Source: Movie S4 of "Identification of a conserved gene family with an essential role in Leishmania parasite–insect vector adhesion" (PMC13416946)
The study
The authors study how Leishmania mexicana, a flagellated parasite, interacts with its insect vector, the sand fly. They delete the parasite gene KIAP4, put it back in an "add-back" line, and compare parental, null mutant and add-back parasites in culture and in female Lutzomyia longipalpis sand flies.

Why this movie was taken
It is one of three matching movies (parental, null mutant, add-back). Flies were fed blood containing parasites, then dissected. This one shows the dissected thoracic midgut of a fly infected with the add-back line (null mutant carrying KIAP4 tagged with mNeonGreen) on day 9 after the blood meal. It is a single-panel, transmitted-light view; no fluorescence is seen in the frames supplied. The line also carries a red flagellar membrane marker (SMP1::mCherry), not seen here. The caption calls it a real-time observation; the frame interval is not stated, and no clock, scale bar or structure labels are visible in the first and last frames.

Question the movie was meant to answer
Where in the dissected gut are the add-back parasites, how many are there, and how do they move or stay in place?

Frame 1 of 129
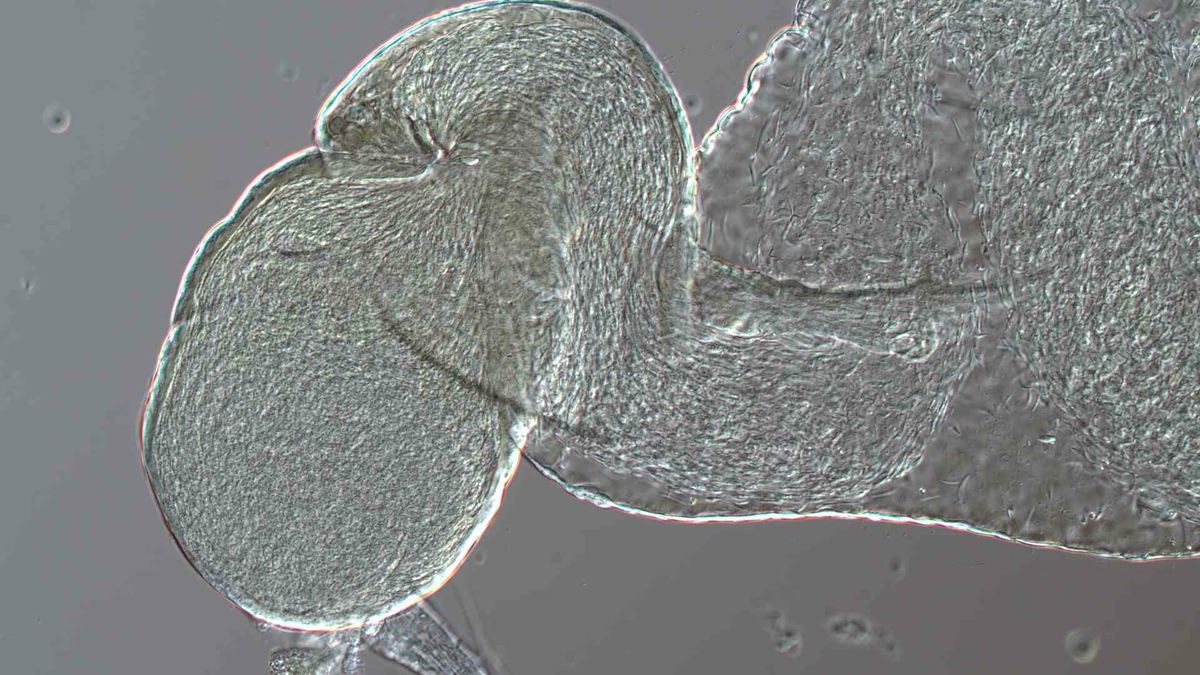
This is the thoracic midgut of a female sand fly, a thin-walled epithelial tube that leads forward to the stomodeal valve, the gate to the foregut. By day 9 the blood meal is normally digested, and in other work *Leishmania* promastigotes have by then moved forward. Some swim by beating the flagellum, others sit in a secreted proteophosphoglycan gel, and haptomonads anchor to the valve's cuticle through a modified flagellum. Proteins named KIAP are needed for that anchorage: parasites lacking KIAP1, 2 or 3 still grow to heavy loads but do not colonise the valve (PMC11322530). The comparison asks whether restoring KIAP4 restores the parasites' numbers, position and retention.

The infection is already very heavy: slender parasites fill the bulging, folded part of the gut almost wall to wall and line up around its bend, as crowded elongated cells do when confined. In the wider gut they form dense masses with sharp borders, while only scattered single cells lie in the clear space between the masses and the wall. Those borders suggest that gel or mutual entanglement holds the masses together, though a transparent gel would not be visible and could fill the clear space too. The blunt-ended, tube-like structure projecting among them may be the valve or a gut fold; without labels I cannot decide. Neither attachment nor swimming can be judged from one still.

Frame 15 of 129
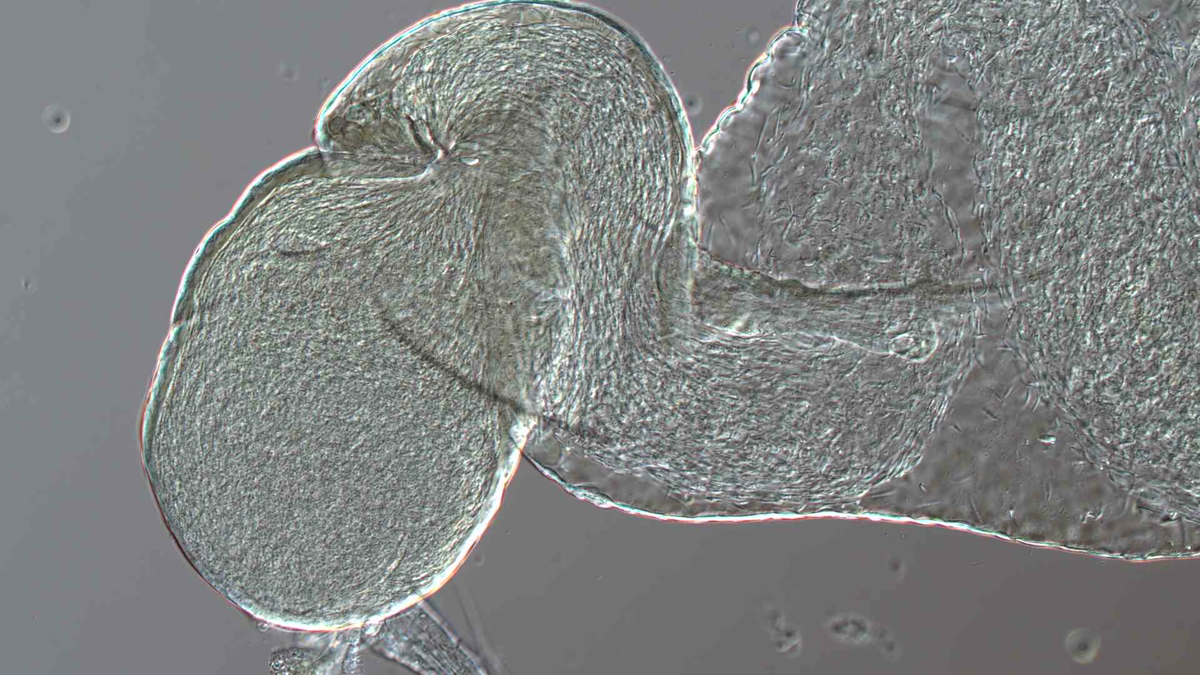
The promastigotes are active but get nowhere. Along the edges of the masses, slender cells swing from one frame to the next about a point that stays fixed; the clearest is a long cell on the border of the looser mass behind the fold, facing the gut wall. In the clear pocket between the masses, a few curved cells tilt and shift by less than a body length while bright particles beside them stay put. Swinging this fast, cell by cell, is what a beating flagellum would produce. *Leishmania* is known to swim flagellum-first, pulled by waves running from flagellar tip to base, but the wave itself is not resolved here.

The packed masses are not quite still. In the narrow segment between the wide gut and the bend, the parasites have crept together toward the bend by a few hundredths of a body length, keeping their neighbours, while the gut wall neither moves nor contracts. Sliding as one body fits cells bound in gel or entangled; what pushes them is not visible. This cohesion does not show KIAP4-dependent anchorage, because no flagellum can be seen attached to valve cuticle.

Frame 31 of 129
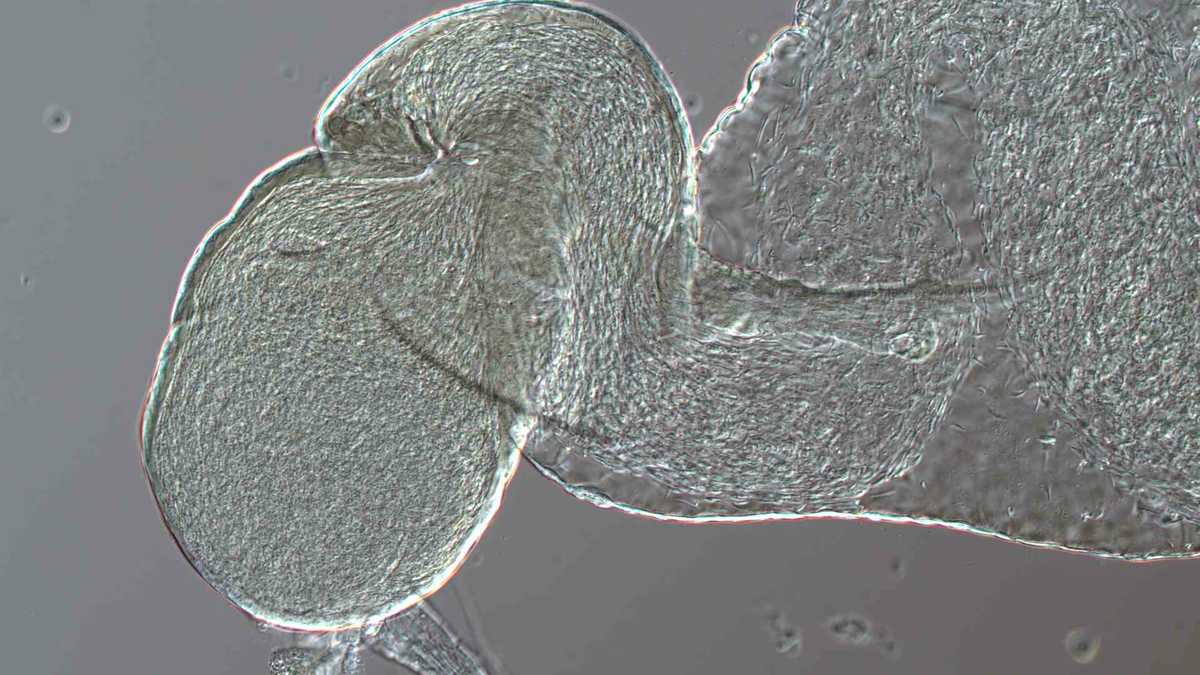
A few pocket cells move on their own while the packed parasites slide together. Near the narrow end of the clear pocket, one slender promastigote travels about one short body length toward the neighbouring mass and bends as it arrives. A second, curved cell reorients against the opposite border, and larger bright particles stay put, so this is probably flagellar movement. Other cells hardly shift: a short one beside the narrow segment's mass moves only a small fraction of its length, and may be immotile, caught in gel or resting on the epithelium. The long cell at the looser mass's border keeps swinging without leaving its place.

The mass in the narrow segment continues to creep toward the bend at an unchanged rate, and the gut wall still does not contract. Neighbours stay together, as gel or entanglement would allow; cells simply crowding might do the same. Because no flagellum-to-cuticle contact is resolved, this cohesion cannot be credited to KIAP4.

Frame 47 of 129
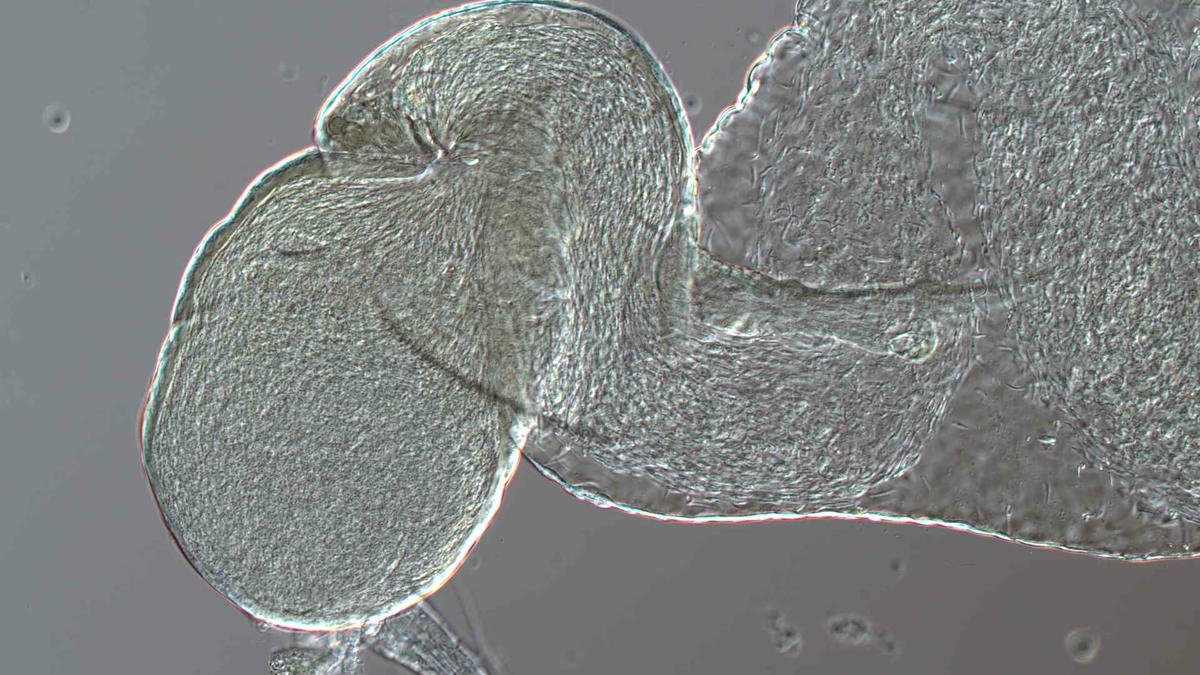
The packed parasites keep creeping as one body toward the bend, so the infection is coherent rather than fixed. Neither the gut wall nor the blunt tube-like structure goes with them; the contents slip past both, which suggests that the tube-like structure is anchored tissue rather than part of the mass.

In the pocket, the cell that had travelled toward the neighbouring mass now stays there and repeatedly bends and tilts. A curved cell near the opposite border shifts by about half a body length and then keeps its place, and other cells farther along barely move. Flexing with little progress would fit cells hindered by gel, touching the epithelium or beating weakly after dissection, and these frames cannot separate those causes. They say nothing yet about whether KIAP4 has restored attachment to the valve.

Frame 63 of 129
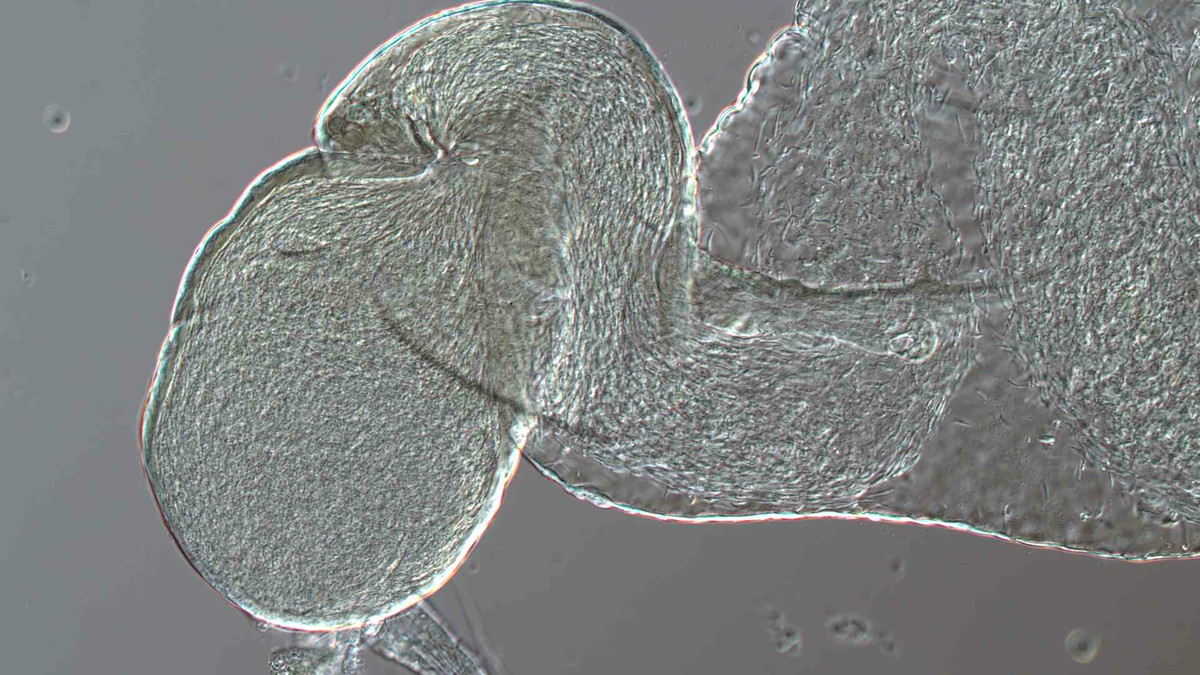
The parasite mass keeps sliding slowly along the gut. In the narrow segment it has now moved toward the bend by about a tenth to a sixth of a body length, faster in mid-lumen than beside the wall, while the mass across the pocket creeps slightly the other way, so the clear pocket between them is slowly widening. The gut wall does not contract, so peristalsis is not seen driving this. Movement that is slowest at the wall is how a viscous or gel-like content would flow under gentle pressure.

In the pocket, most slender promastigotes remain beside the same neighbours. One or two near its narrow end bend or tilt, and I see no cell cross the pocket or leave a mass. Free-swimming promastigotes would normally travel, so these cells are probably hindered by gel, resting on the epithelium or weakened after dissection. The caption's 'real-time' suggests the recording lasts only seconds, which could hide slow travel. Attachment to the valve remains unresolved.

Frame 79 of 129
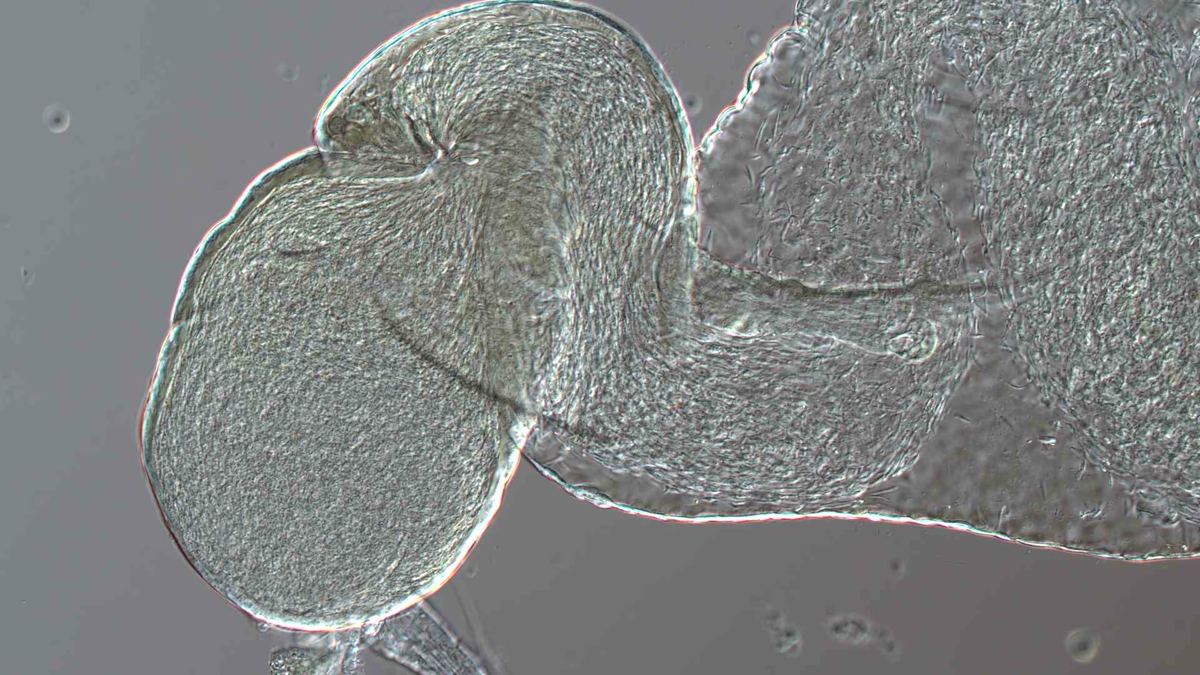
The parasites continue their slow joint creep toward the bend, and the gut wall shows no contraction that would explain it. Within the mass the cells keep the same neighbours, so they are being carried together rather than swimming individually.

In the pocket, a short promastigote beside the narrow segment's mass drifts toward the pocket's narrow end by roughly a quarter of its length, with little change of shape. That smooth drift could be passive carriage, gliding on weak beating, or both. The flexing cell nearer the narrow end drops out of view, having turned or left the focal plane, while the curved cell at the opposite border stays at nearly the same spot. The masses' lasting cohesion fits a gel or entangled cells, but dense packing alone could also slow dispersal. No flagellar attachment to valve cuticle is resolved, so the role of restored KIAP4 stays open.

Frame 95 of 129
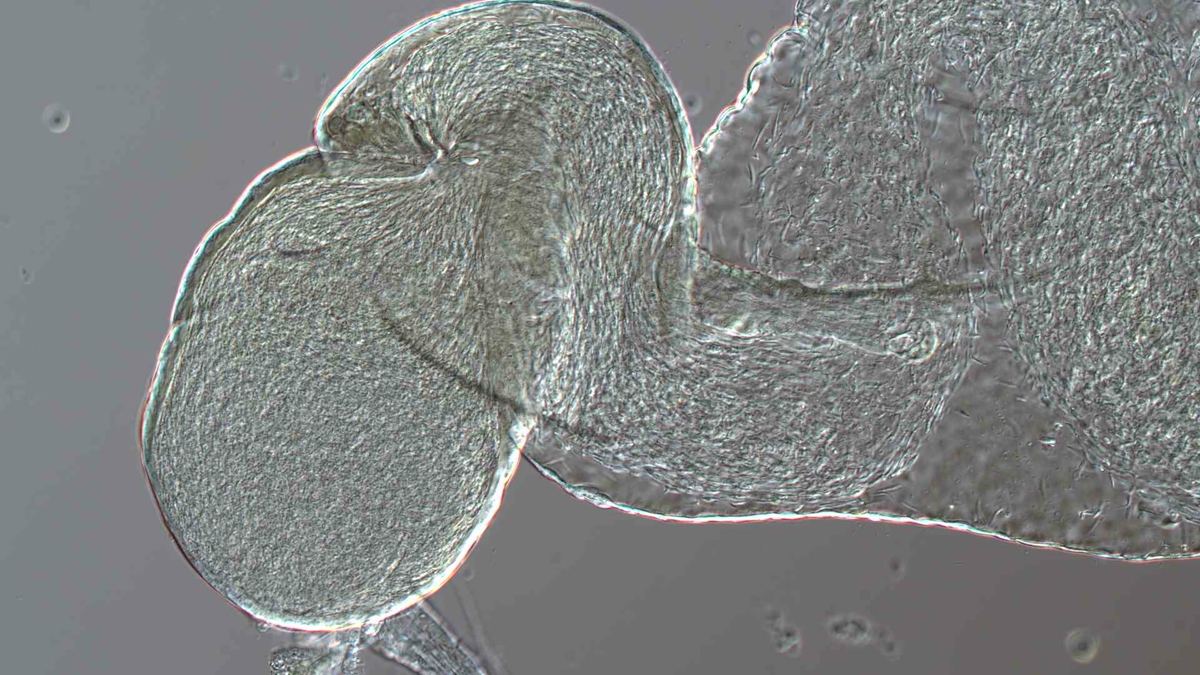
The parasite contents creep on toward the bend at the same rate, and no promastigote visibly crosses the pocket or leaves a mass. The short cell beside the narrow segment's mass again drifts toward the pocket's narrow end by about a quarter of its length, more than the mass beside it moves. Nearer the narrow end the curved cell straightens, and another slender cell comes into view beside the same border. The long cell behind the fold still tilts about a fixed point.

Active swinging with little net travel thus repeats across separate places. Hindrance by gel, contact with the epithelium or weak beating could each explain it. The gut wall keeps its outline: it does not contract, though steady muscle tone would look the same. The infection remains dense and coherent, with no evidence here that distinguishes gel or crowding from KIAP4-dependent attachment.

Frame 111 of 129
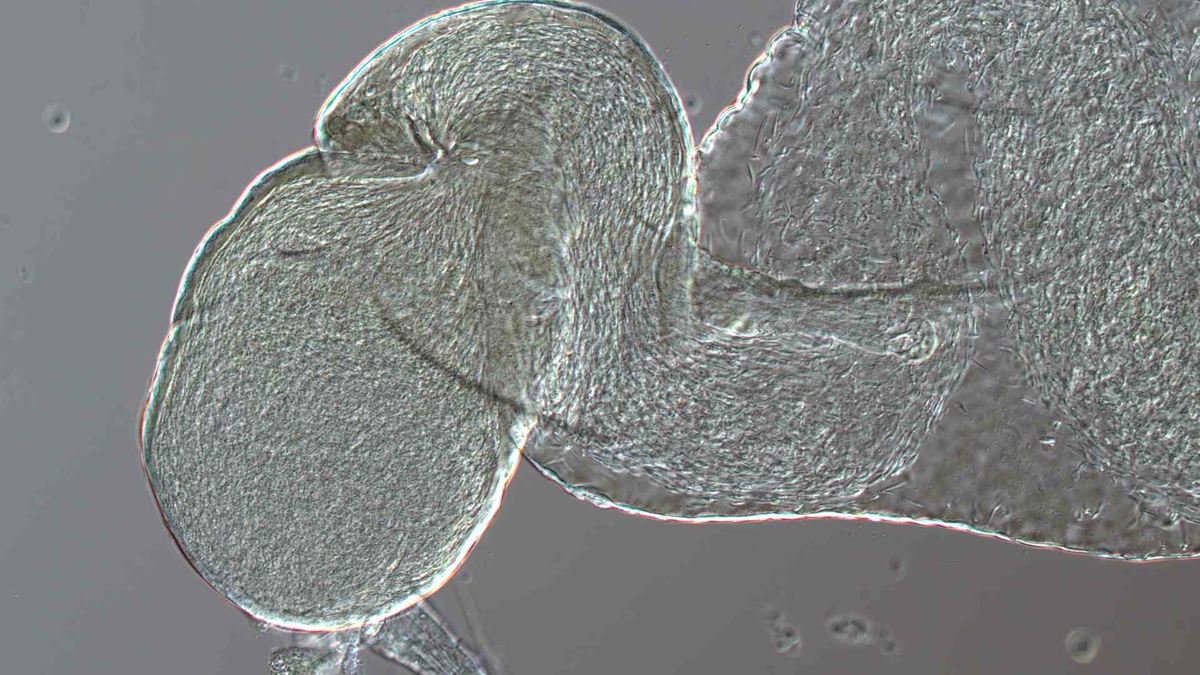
The parasites still move as a body: the mass in the narrow segment creeps toward the bend without shedding cells into the pocket, and the gut wall does not contract. In the pocket, the short cell beside this mass keeps drifting toward the narrow end and now begins to rotate. Slender cells at the opposite border tilt slightly, and the larger bright particles stay where they were. Beside the gut wall, the long cell at the edge of the looser mass swings from frame to frame but remains at its post.

The masses therefore cohere, but cohesion is not the same as anchorage, because the whole content can slide. Gel, entanglement, dense packing or weak beating after dissection could each keep neighbours together. The add-back parasites are clearly abundant here, but whether KIAP4 accounts for their number or mobility needs the parental and null-mutant movies.

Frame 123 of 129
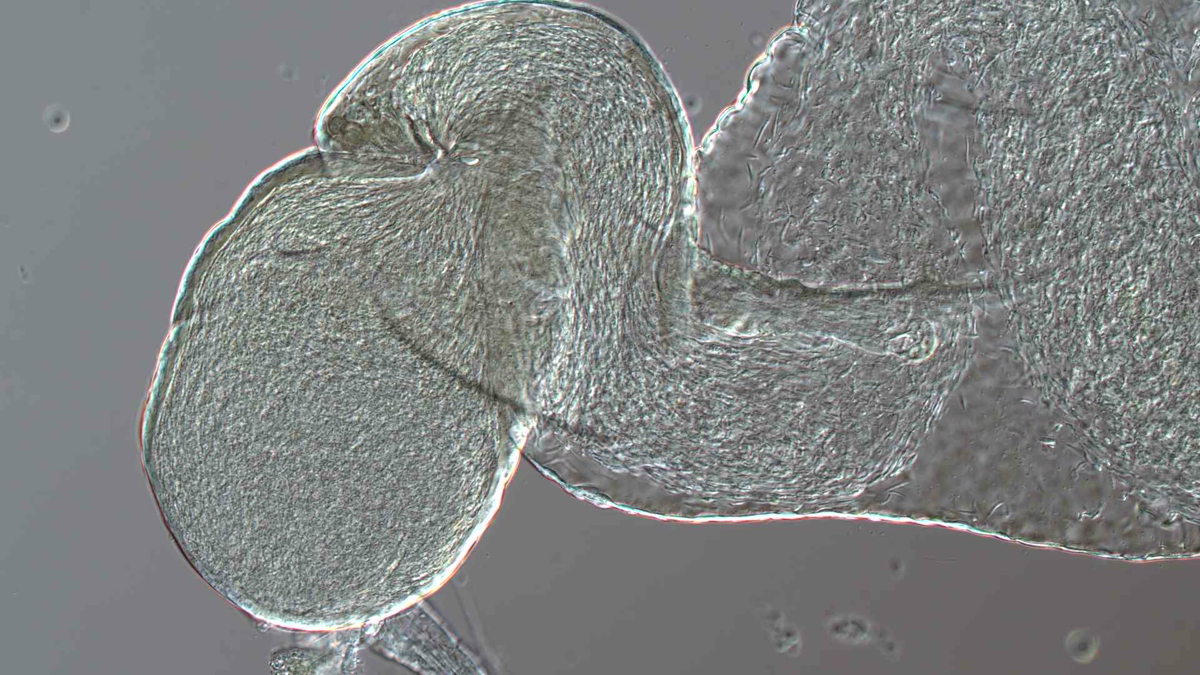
Beating becomes plainest where cells are rooted in a mass. At the edge of the mass across the pocket, close to the gut wall, one parasite flexes from frame to frame and throws a thin end into the clear space, while its other end stays in the crowd. The short cell on the opposite side turns almost parallel to the pocket's border and drifts on toward the narrow end. No cell visibly crosses the pocket or joins or leaves a mass.

The packed contents continue their slow creep toward the bend, and the gut wall does not contract. Cells that beat hard yet go nowhere are probably restrained by their surroundings rather than exhausted, which makes weakness after dissection a poorer explanation for those cells. Gel or entanglement would do this. A parasite rooted among other parasites is not one attached to cuticle, so this still does not show that restored KIAP4 is anchoring parasites to the valve.

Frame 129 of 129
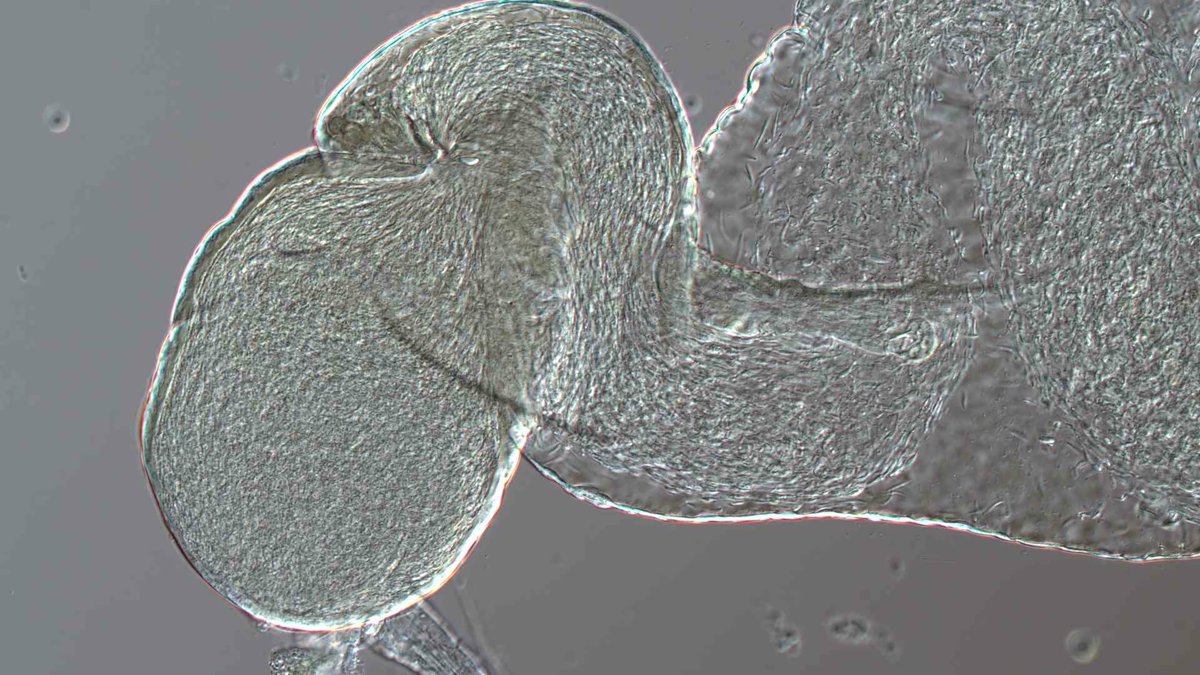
The parasite population ends the recording densely packed and still sliding. Over the whole movie the mass in the narrow segment has moved toward the bend by about a fifth to a third of a body length, fastest in mid-lumen and almost not at all beside the wall. Around the bend the aligned parasites move along their own alignment, more slowly. The gut wall does not contract, so the driving force is unseen; pressure or relaxation after dissection is a guess. In these last frames the rooted cell at the far border still flicks its thin end, and the long cell behind the fold keeps its place.

The short pocket cell has by now travelled more than one body length since early in the movie and turned to lie along the border, so net travel is possible but slow. The add-back line can therefore sustain a heavy infection to day 9 in which cells beat but stay among their neighbours. Whether KIAP4 is needed for that, or restores anchorage to the valve, requires the matching movies and a view of flagella on cuticle.

